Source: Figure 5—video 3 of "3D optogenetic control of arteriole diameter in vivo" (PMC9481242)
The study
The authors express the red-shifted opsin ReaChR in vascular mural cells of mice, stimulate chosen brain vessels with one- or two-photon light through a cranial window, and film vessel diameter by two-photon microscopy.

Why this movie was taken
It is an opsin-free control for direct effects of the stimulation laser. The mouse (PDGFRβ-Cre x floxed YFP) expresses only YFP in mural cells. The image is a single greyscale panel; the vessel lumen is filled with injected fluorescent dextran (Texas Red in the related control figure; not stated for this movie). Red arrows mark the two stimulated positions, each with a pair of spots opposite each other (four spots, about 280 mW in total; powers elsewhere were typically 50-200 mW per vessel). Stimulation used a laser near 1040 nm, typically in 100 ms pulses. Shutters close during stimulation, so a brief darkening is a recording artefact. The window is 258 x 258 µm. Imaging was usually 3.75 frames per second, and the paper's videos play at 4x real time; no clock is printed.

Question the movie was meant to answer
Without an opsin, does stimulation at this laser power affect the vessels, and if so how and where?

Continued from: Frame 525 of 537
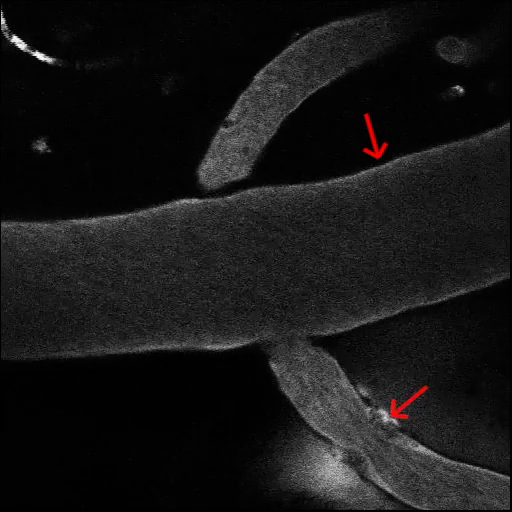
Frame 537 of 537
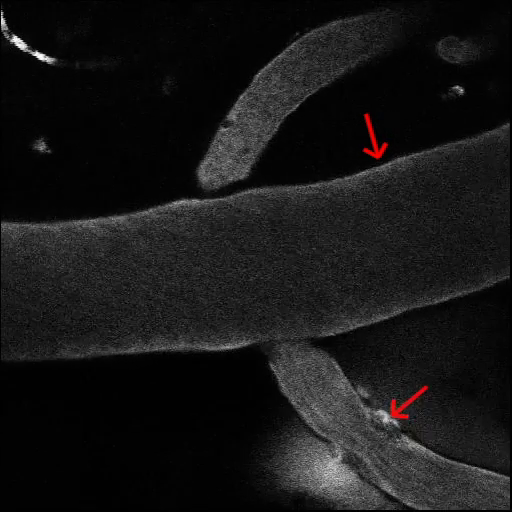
The smaller vessel ends the movie still constricted at its waist and still leaking, about 18 s after the second pulse. Opposite the arrow, a narrow bright neck continues to link lumen and cloud beside the dextran-free body, and the cloud, now about 53 µm across, gains a further 15% or so in total signal. The body stays anchored without clear growth while streaks shift past it; a platelet plug remains a guess, and it has not stopped the escape. The arrow-side haze keeps thinning near the wall but remains visible across the tissue gap. The waist holds at about 87% of its earlier width, while the stretch by the trunk has recovered almost completely.

Overall, light alone at this power affected the smaller vessel without an opsin: first a reversible constriction with focal wall damage, then rupture, leakage and slower recovery. The trunk showed no lesion or constriction centred on its target, perhaps because its mural cells contract weakly or its wall received less effective energy; its even narrowing of 4-5% after the second pulse, partly reversed by now, may be passive. Constriction at such power therefore cannot be credited to ReaChR alone.

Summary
Arteriolar muscle sets lumen width by Ca2+-driven actomyosin contraction, while the wall retains plasma. Times assume 3.75 images per second; the movie shows each image twice.

Both targeted vessels held steady until the first pulse (about 7 s). The smaller vessel, probably an arteriole, then formed a dextran-free spot at its wall within one image, began constricting in just under 1 s, and lost about a third of its width near the target by 5-6 s after the pulse. Its lumen recovered to about 97% by 20 s after the pulse, but two facing wall lesions remained.

The second pulse (about 53.5 s) immediately opened rounded voids at both lesions. Constriction of about 20% followed within 2-3 s along most of the visible vessel, and dextran probably leaked from both sides. The arrow-side leak lost its bright core by about 5 s, surged again at about 9-11 s, then thinned without vanishing. The opposite cloud kept growing and brightening to more than 50 µm across by the end (about 71.5 s). The stretch nearest the trunk recovered while the waist stayed at about 87%. The trunk showed no lesion or local constriction, only an even narrowing of 4-5% after the second pulse that partly reversed.

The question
Yes: without an opsin, this laser power constricts and injures the smaller vessel at its two spots. Frames 53-131 show the first lesion, the constriction and the start of relaxation; frames 131-199 show the recovery. Frames 403-439 show the voids, renewed constriction and probable leakage, with the leak and waist still present at 537. The trunk, targeted too, kept an intact edge; its slight even narrowing could be focus, passive movement or weak contraction.

The movie clearly answers whether, where and when, but only partly how. Heating, cavitation and membrane injury remain candidates, since neither Ca2+ nor temperature is shown. In the companion movie of the same site at about 200 mW, the smaller vessel's width stays within about 1% and no lesion appears, so at this site the threshold probably lies between the two powers. The energy reaching each wall is unknown.

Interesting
1. The second pulse did more harm, opening voids exactly where lesions already sat. Lesion material may absorb light and seed gas or cell swelling. The voids are certain, priming is a guess. Test: repeat equal, measured pulses on fresh and previously injured wall, with high-speed imaging and a membrane marker.

2. The first constriction was deep and focal, fading over tens of micrometres to both sides; the second was shallower and more even, and recovered first near the trunk. Signals may spread between muscle or endothelial cells through gap junctions, while injured muscle recovers slowly. I am fairly confident of the pattern, not the cause. Test: image a mural-cell Ca2+ indicator with and without gap-junction block.

3. The two breaches behaved differently: the arrow-side leak waned, surged and waned, while the opposite one kept feeding its cloud past an anchored dextran-free body. In other laser-ruptured cortical arterioles, plasma escaped far longer than red cells, suggesting a porous clot [PMC3197572]. The asymmetry is fairly secure within this focal plane, the plug is uncertain. Test: label platelets, inhibit them, and take z-stacks.

